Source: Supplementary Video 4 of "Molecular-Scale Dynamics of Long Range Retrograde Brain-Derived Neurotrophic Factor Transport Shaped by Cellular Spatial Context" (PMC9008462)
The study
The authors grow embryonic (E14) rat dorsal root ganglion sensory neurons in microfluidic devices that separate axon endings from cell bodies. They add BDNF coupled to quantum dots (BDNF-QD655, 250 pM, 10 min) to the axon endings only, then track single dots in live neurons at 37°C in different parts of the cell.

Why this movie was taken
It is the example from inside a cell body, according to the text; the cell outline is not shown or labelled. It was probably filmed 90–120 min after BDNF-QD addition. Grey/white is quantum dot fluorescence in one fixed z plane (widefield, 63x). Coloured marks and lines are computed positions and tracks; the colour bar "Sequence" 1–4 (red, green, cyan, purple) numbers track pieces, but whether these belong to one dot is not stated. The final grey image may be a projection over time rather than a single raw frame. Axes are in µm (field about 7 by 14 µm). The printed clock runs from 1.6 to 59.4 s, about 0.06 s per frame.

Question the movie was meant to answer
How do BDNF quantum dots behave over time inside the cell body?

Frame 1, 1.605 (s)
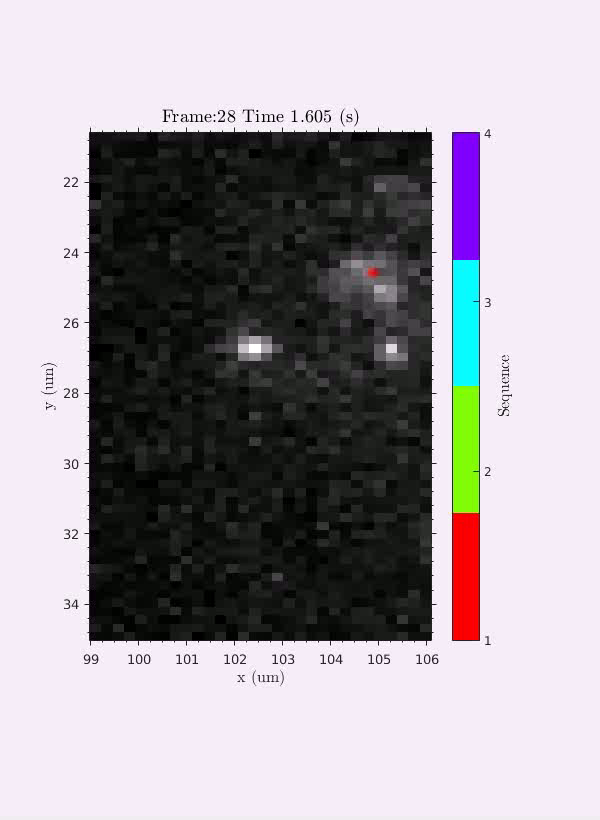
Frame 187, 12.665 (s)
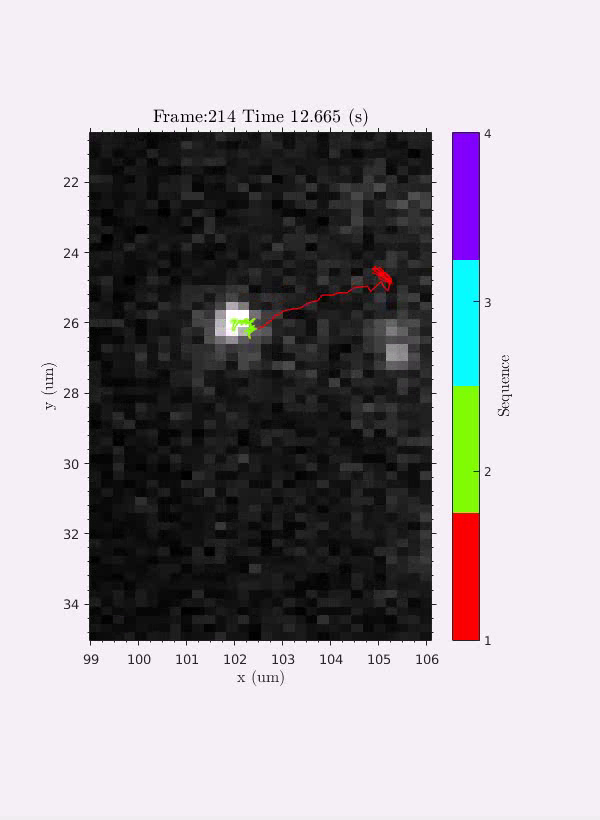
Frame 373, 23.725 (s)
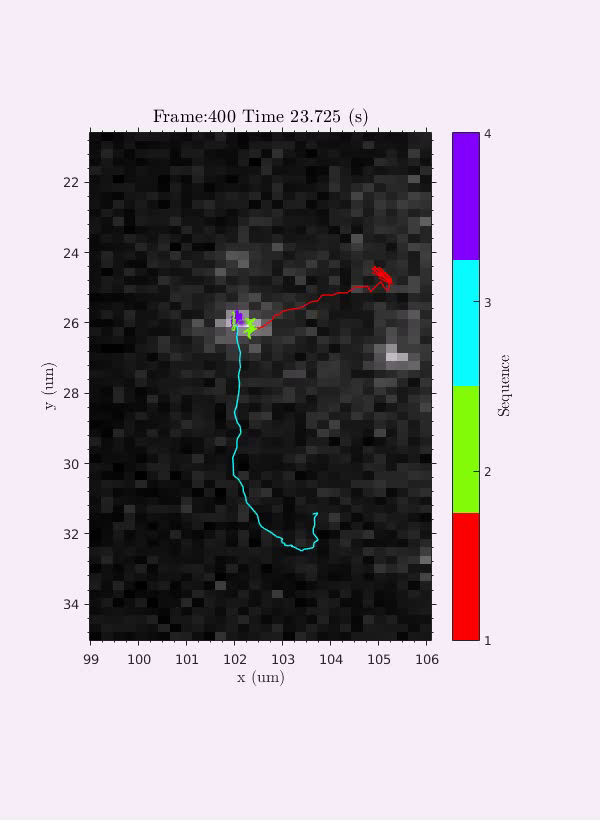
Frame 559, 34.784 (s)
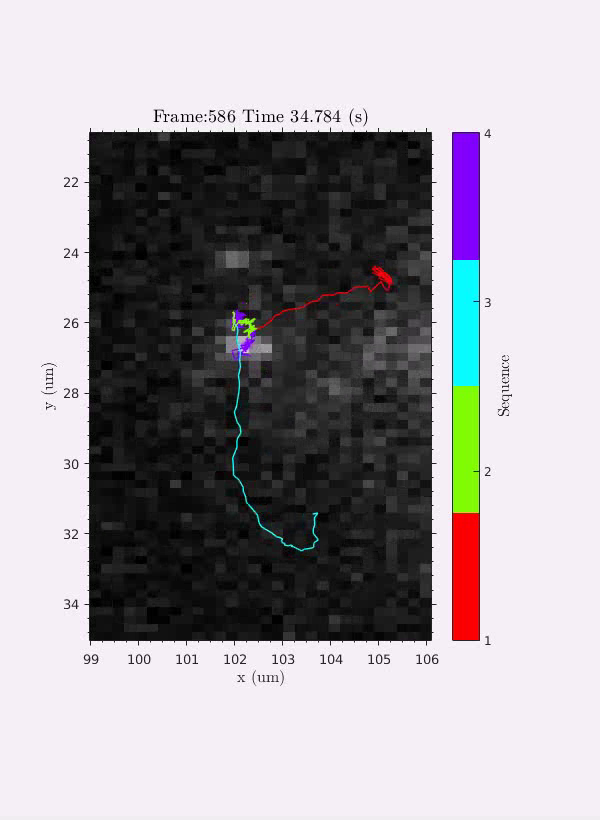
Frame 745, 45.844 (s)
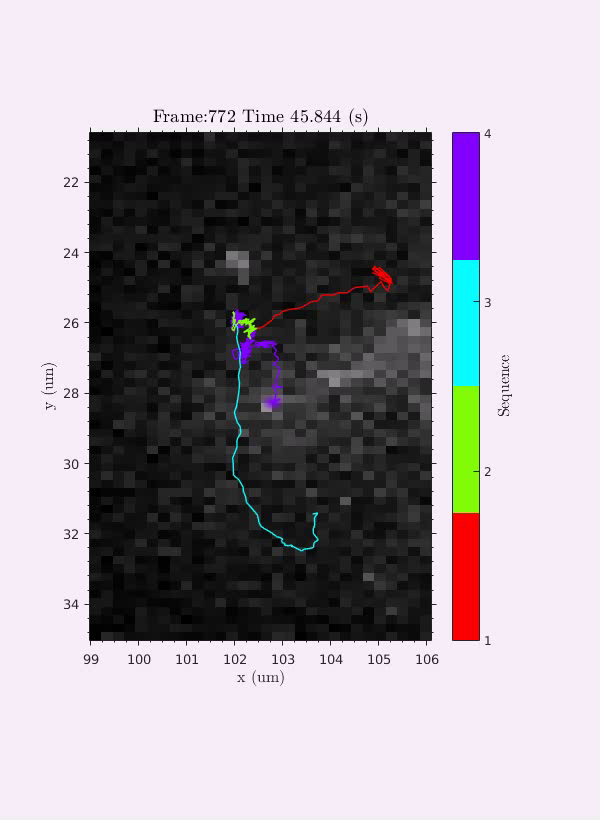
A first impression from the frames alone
A fast carrier stops beside a second carrier, stays with it for about 9 s, then one of them leaves. Seen: the incoming carrier crosses nearly 3 µm and stops next to a carrier that was already there by about 4.3 s. Two spots 0.4–0.7 µm apart can be made out for much of the pairing, and at about 13.9 s one departs while signal remains behind. Known: endosomes can dock, kiss-and-run, fuse and divide, or be stalled by microtubule crossings, ER or other organelles. Inference: spots that can be told apart argue against full fusion and favour docking or a shared obstacle. If this is contact, it would be a place where BDNF-receptor cargo could be exchanged in the soma.

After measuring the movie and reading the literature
Two BDNF carriers meet, linger together, then part
In one event in one nerve cell body, a moving BDNF carrier stopped beside a second one, the two stayed close as mostly separate spots for about 9.5 seconds, and then one left, an encounter the authors themselves note in their supplement.

The decisive tests of contact and cargo exchange (two colours, 3D, many encounters) cannot be run on this movie. What follows is one event in one cell.

Two BDNF quantum-dot carriers meet inside a sensory neuron's cell body. One runs 2.7 µm at about 2 µm/s and slows. It begins blurred and sharpens as it arrives, so it moves into the focal plane where a second, sharp carrier already sits. For about 9.5 s the two stay together near the cell edge; then one runs off at about 2.8 µm/s while signal stays behind.

Two spots are really there. A two-spot fit clearly beats a one-spot fit in 43 of 54 sampled frames, at 0.3-0.8 µm separation, against 2 of 53 frames of single spots. In brief spells, mainly around 11.5 and 13.8 s, they cannot be separated. Lasting full fusion is therefore unlikely; momentary contact is not excluded.

One correction: the neighbour was not waiting at the final meeting point. It sat nearly still about 0.6 µm away and shifted to join the newcomer within a second, with no matching drift in a reference spot. That hints at a link. Several results go against it. A resting spot made a similar shift with no visible arrival, once in about 74 s of resting spots. The pair's motion correlates in x but not y. The newcomer slowed while still about 1 µm away, which fits a shared stopping place at the cell margin (inference). Of two other runs, one ended alone and one cannot be judged.

Cargo exchange is not supported. Departing and left-behind spots add up to the pair, and the departing spot is as bright as the original resident. The left-behind spot is dimmer than the incoming one, but saturation and focus make brightness a weak test.

No second cell-body movie exists. In an axon (Video 3) one carrier halts where another has stopped and one leaves within about a second, possibly a pass-by with swapped labels. Video 6 shows a travelling pair.

The event is in the source paper: this video's legend notes "the apparent interaction of two of the BDNF-QD complexes" and says tracks were cut at its beginning and end. Figure 4 counts no moving pairs in cell bodies, and the text discusses axonal pairs only. Kiss-and-run encounters lasting seconds, with cargo flow, are known in worm gut and HeLa cells. Left unreported are only the measured gap, dwell and shift.

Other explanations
Docking or kiss-and-run with possible cargo exchange (about 15%). For: the resident moves after arrival, both are in focus together, and there are single-spot-like intervals near 11.5 and 13.8 s. Against: two spots resolved in 43 of 54 frames; no clear transfer of intensity, since departing plus left-behind (about 275) matches the pair (about 265) and the departing spot matches the resident before arrival. The left-behind spot (about 135) is dimmer than the incoming one (191-227), which could be read as loss, but focus and clipping make that comparison unreliable.
Chance overlap in projection (about 15-20%). For: one z plane, one event picked afterwards, 1 of 2 evaluable run ends; with about 3 sharp spots in about 100 µm² I estimate about a 5% chance of a run ending within 0.7 µm of another (inference; no randomised test was possible). Against: both in focus, long dwell, shift together.
Brief complete fusion then fission (<5%). Against: resolved spots in most frames; unresolved spells also expected from separations below about 0.4 µm or a tilt along z.
One elongated or multi-dot organelle: excluded before 4 s, since two well separated spots are seen.
Artefact of tracker, drift, compression or overlay (<3%): seen in raw grey pixels; single-spot controls positive in only 2 of 53.

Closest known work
PMC9008462 (opened; source): the same event, called an apparent interaction; left over are only the measurements (gap, dwell, resident's shift, control fits).
PMC3986401 (opened by keyword passages; same group, single BDNF dots in nodose cell bodies): same probe and compartment; the passages returned described no two-carrier encounter.
PMC9359993 (opened by keyword passages; FERARI; nearest outside paper): vesicles kiss-and-run on sorting endosomes in worm gut and HeLa, residence times in multiples of 7 s and 4 s, with cargo flow. Same arrive-stay pattern on a scale of seconds; differs in labelled compartments, statistics and genetics, and it is not in neurons.
PMC8186482 (late endosome-lysosome tethering) and PMC7873188 (pausing at microtubule ends): abstracts only, not opened.

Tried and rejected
Resident's shift as proof of engagement: control run on resting spots found 1 comparable shift in about 74 s without a visible arrival, so demoted to a hint. Run ends beside other spots: 1 of 2 evaluable, too few. Intensity transfer: up to 6 saturated pixels and focus change dominate. Identity of the leaver: intensity matches the original resident, but spots overlap at 5.0, 11.2-11.8 and 13.7-13.9 s. Correlated motion: only x correlates, few samples; a first attempt used a wrong column and selected no frames. A second meeting at the end of the movie: saturated blob with shifting sub-peaks, could be refocusing or two spots; undecided. Stage drift: none large enough.

